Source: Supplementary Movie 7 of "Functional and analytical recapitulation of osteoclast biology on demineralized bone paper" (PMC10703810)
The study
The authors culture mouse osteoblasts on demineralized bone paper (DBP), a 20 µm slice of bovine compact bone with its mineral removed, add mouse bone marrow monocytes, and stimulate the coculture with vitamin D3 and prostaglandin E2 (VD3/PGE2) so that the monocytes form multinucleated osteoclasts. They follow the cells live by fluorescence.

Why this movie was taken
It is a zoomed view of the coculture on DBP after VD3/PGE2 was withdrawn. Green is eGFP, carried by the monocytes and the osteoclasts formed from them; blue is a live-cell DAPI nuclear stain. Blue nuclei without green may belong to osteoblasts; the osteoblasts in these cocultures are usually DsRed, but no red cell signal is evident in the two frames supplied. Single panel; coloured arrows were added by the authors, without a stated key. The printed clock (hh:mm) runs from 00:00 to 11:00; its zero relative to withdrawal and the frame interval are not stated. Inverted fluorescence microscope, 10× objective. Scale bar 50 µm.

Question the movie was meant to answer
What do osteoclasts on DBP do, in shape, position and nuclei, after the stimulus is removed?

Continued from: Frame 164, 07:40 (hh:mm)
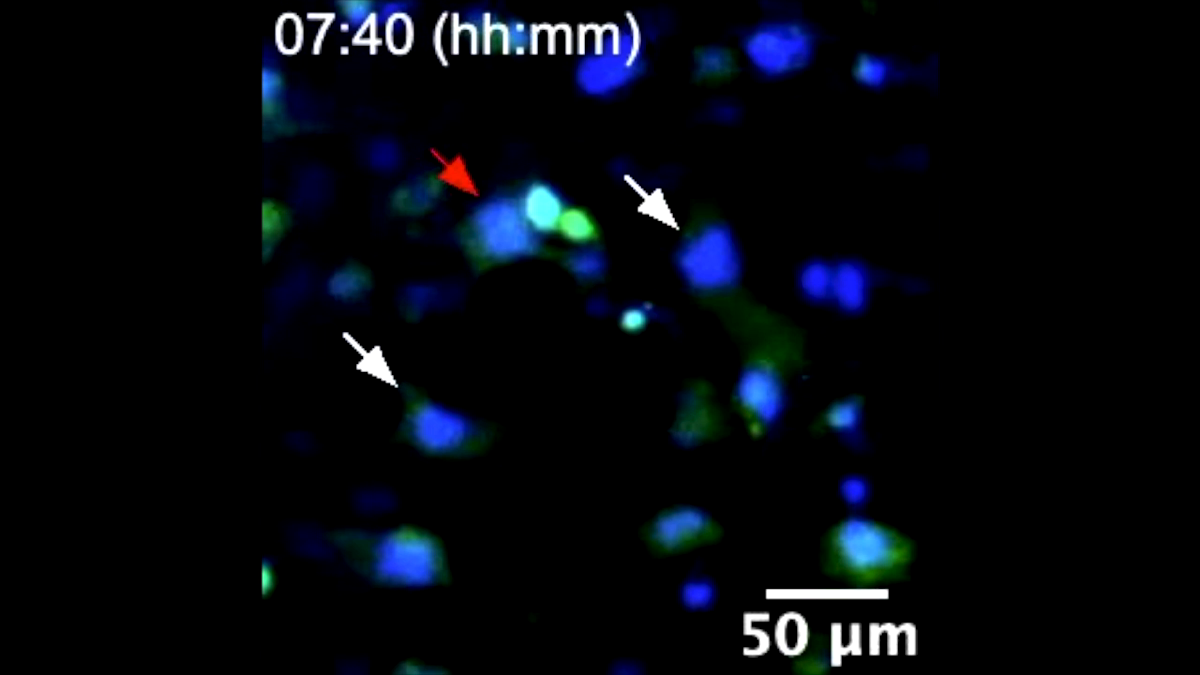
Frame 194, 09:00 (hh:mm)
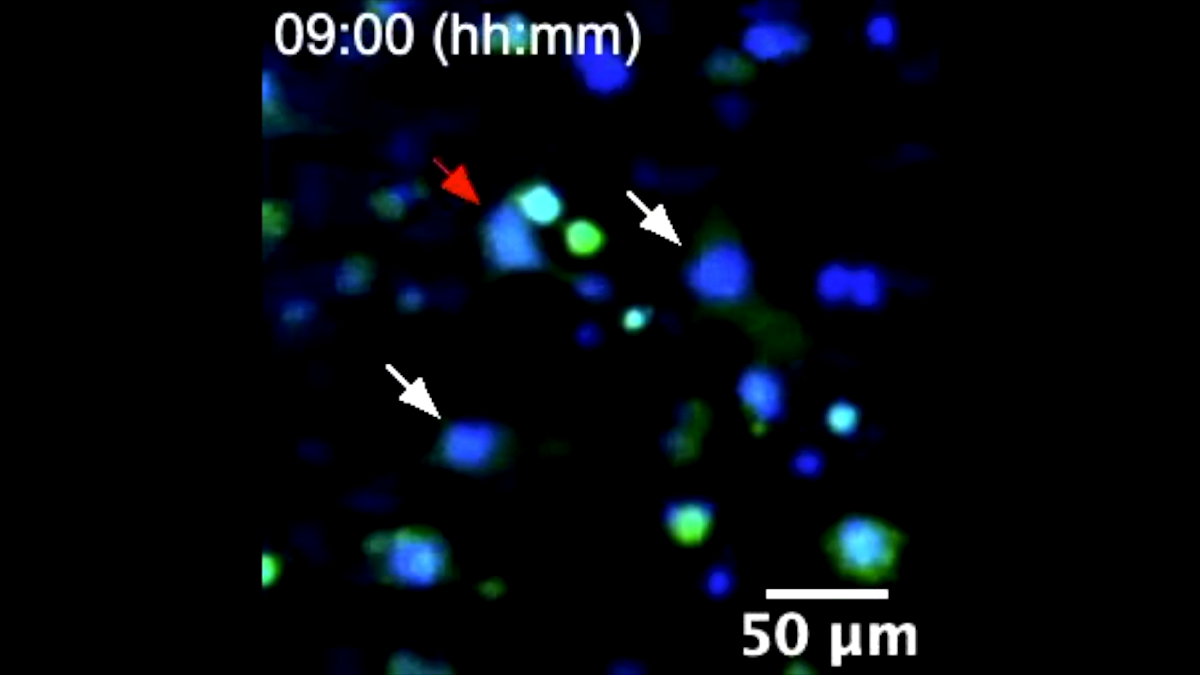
The three osteoclast pieces stay separate and intact, but they behave differently. The first daughter is the most mobile, shifting its nuclei about 14 µm along its recent course; it briefly draws out a thin rear process by 08:40, then pulls in to a compact outline, as expected when a migrating cell releases its tail. The arm-end daughter creeps only about 7 µm toward its lamella, with a faint veil behind, so the lamella is probably advancing slowly or just holding the cell.

The parent remnant loses its eGFP skirt and tightens around its nuclei. The small DNA-positive body moves about 10 µm away on a thin eGFP strand. Since it came from the osteoclast's nuclear bar, this is probably a third, much smaller fission attempt rather than a tethered neighbour, though the strand has not parted.

The DNA-poor body rounds up and separates from its DNA-bright partner, which leaves both apoptosis and two distinct cells possible. Two other small eGFP-positive cells round up and brighten, one by 08:00 and one after 08:40. This may be death as RANKL support wanes, but detachment would look similar.

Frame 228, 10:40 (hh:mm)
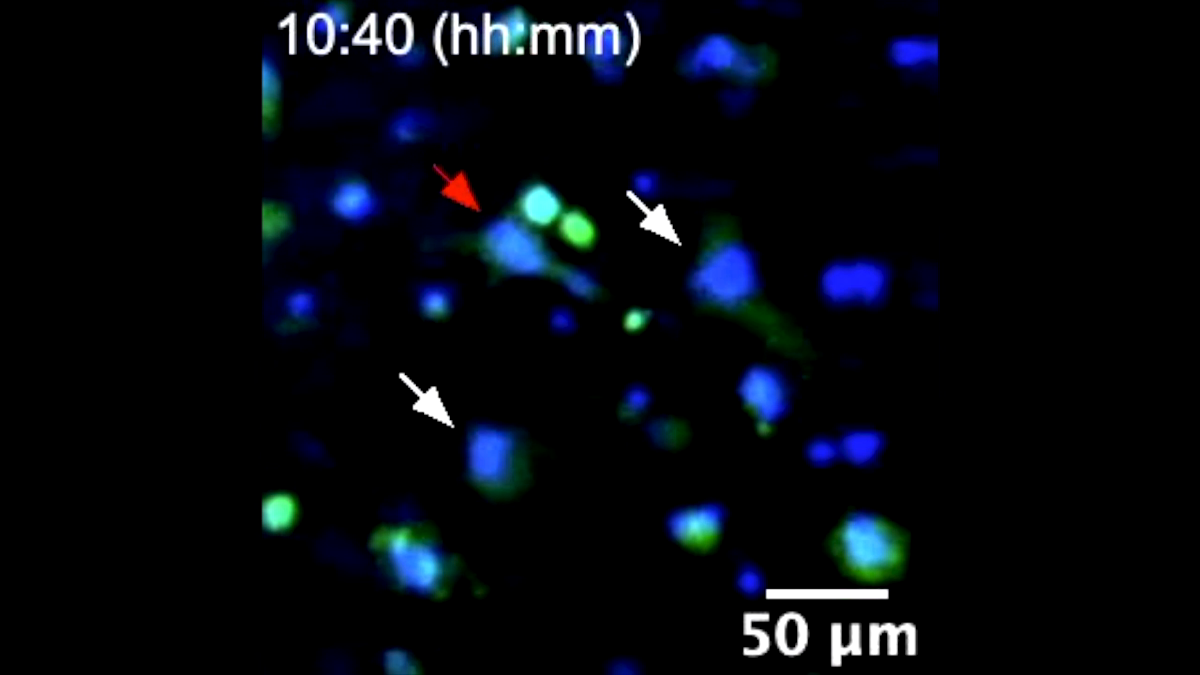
The parent remnant is now regaining its own polarity rather than fragmenting further. Its small DNA-positive body, which I raised as a possible third fission, comes about 8 µm closer to the main nuclei, and its eGFP strand shortens and thickens. The link is probably cytoplasmic and contractile, reeling the stray nucleus back in. By 09:40 the remnant also sends fine processes out the opposite side, becoming multipolar.

The first daughter keeps crawling, its nuclei moving about 10 µm while eGFP-positive cytoplasm gathers on the side it moves toward, as a leading lamella would. The arm-end daughter's nuclei hardly move; its lamella narrows into a strip, suggesting it is anchored. All three pieces thus survive with compact, unfragmented nuclear masses.

The DNA-poor body drifts back against its DNA-bright partner, both still eGFP-bright, which leaves their identity open. A small rounded eGFP-positive cell beyond the arm-end daughter loses its eGFP between 09:40 and 10:00 while a bright DNA signal remains in place. That fits cytoplasm leaking from a dying cell better than defocus, although the cell could have left and exposed another nucleus beneath it.

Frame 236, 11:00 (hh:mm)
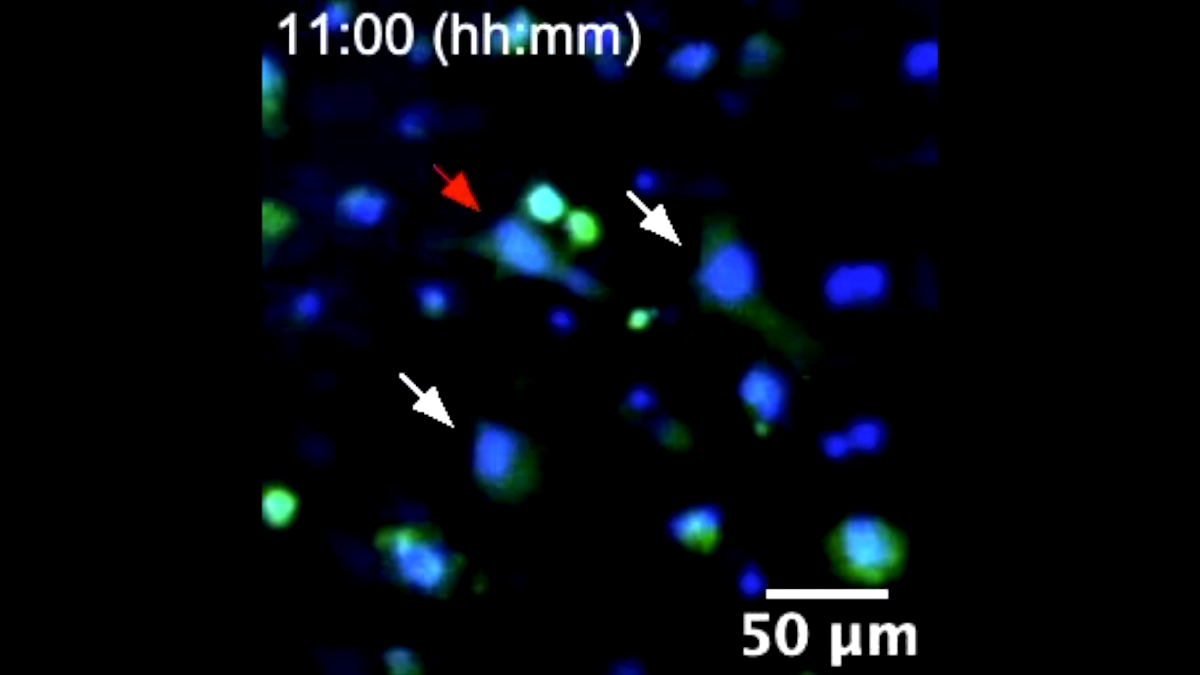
The three osteoclast pieces end the movie as separate, intact cells, each with a compact nuclear mass and no sign of rejoining, which best fits fission into viable, osteomorph-like cells. Their survival beyond 11 hours is untested, and without a stimulated control the movie cannot show that withdrawal caused the splitting.

The pieces barely move over these 20 minutes. The first daughter and the parent's main nuclei appear to advance 2–3 µm, but neighbouring cells on that side, including one that had not moved for hours, shift about 2 µm the same way, so this is mostly the matrix moving rather than crawling. The small DNA-positive body nevertheless draws about 4 µm closer to the parent's nuclei, so the strand between them shortens again. That supports a contractile link and makes a third fission less likely for now. The parent's opposite process broadens at the base, probably as cytoplasm flows in. The first daughter keeps its eGFP concentrated ahead, and the arm-end daughter keeps its strip.

Elsewhere, a touching eGFP-positive pair parts to nearly 30 µm between nuclei, probably two motile cells separating, although another small fission is possible.

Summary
In this coculture, osteoblast RANKL, induced by VD3/PGE2, is expected to drive monocytes to fuse into osteoclasts and to sustain them. Here, after withdrawal, one large eGFP-positive osteoclast with a packed nuclear mass divides without rounding up or fragmenting. It first protrudes on several sides (by 01:20), then its nuclear mass becomes lobed (02:00) and sorts into two groups (02:40). By 03:40 the groups are pulling apart on an almost single cytoplasmic strand, probably drawn out by opposing traction. That bridge thins and is no longer detectable at 06:00, though an aligned fibre shows briefly at 06:20. The larger portion then repeats the process, its arm-end nuclei losing any visible link by 06:20, so three separate nucleated pieces are clear by 07:40. Afterwards the first daughter keeps crawling, the arm-end daughter creeps behind a narrowing lamella, and the parent remnant loses its cytoplasmic skirt, then regains processes. All three remain intact at 11:00. Some small eGFP-positive neighbours round up and may die.

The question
The movie answers partly. For this osteoclast, the sequence is clear: it elongates, partitions its nuclei and very probably undergoes two fissions, and the products then move apart (compare 00:00, 03:40, 06:00, 07:40 and 11:00). In other work, osteoclasts likewise form nucleated compartments on long thin bridges that often break, sometimes in successive rounds, and the products can fuse again (PMC3349023). Intact nuclear masses and continued motility favour osteomorph-like cells over apoptotic fragments. Individual nuclei cannot be counted, so nuclear number per daughter is unknown. One cell, no stimulated control and an unstated withdrawal time mean the movie cannot show that withdrawal caused fission; in mice, fission also occurs under RANKL stimulation (PMC7938889). In the authors' stimulated movie on DBP, two eGFP-positive cells joined by a thread instead merge, but that is one chosen field. In their wider withdrawal movie, large eGFP-positive cells on DBP fall from about 30 to about 10 over 43 hours, by fission, death or both.

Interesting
Nuclei sorted into two groups about three hours before the first bridge was lost (02:40 to 05:40–06:00). Active nuclear transport may therefore set where the cell splits, rather than severing distributing nuclei passively. I am confident of the order, not the mechanism. Imaging H2B, tubulin and actin reporters, with acute myosin II or dynein inhibition, would test it.

Both daughters moved about 20 µm between 06:00 and 07:40, but from then to 11:00 the first daughter moved about 25 µm and the arm-end daughter about 10 µm. The slower one had by then spread a lamella onto another eGFP-positive cell, so contact may have held it; unequal adhesion is another possibility. The difference comes from one pair. Tracking many sibling pairs with podosome markers would test this.

A small DNA-positive body, traceable to the middle of the osteoclast's nuclear bar at 04:40, was left between the two separating masses. It moved away from the parent remnant on an eGFP strand by 09:00, then drew closer by 10:40 and 11:00. This is probably a third fission that stalled and reversed; confidence is moderate, since an underlying neighbour's nucleus cannot be excluded. Photoactivating a cytoplasmic reporter in the remnant would show whether cytoplasm is shared.

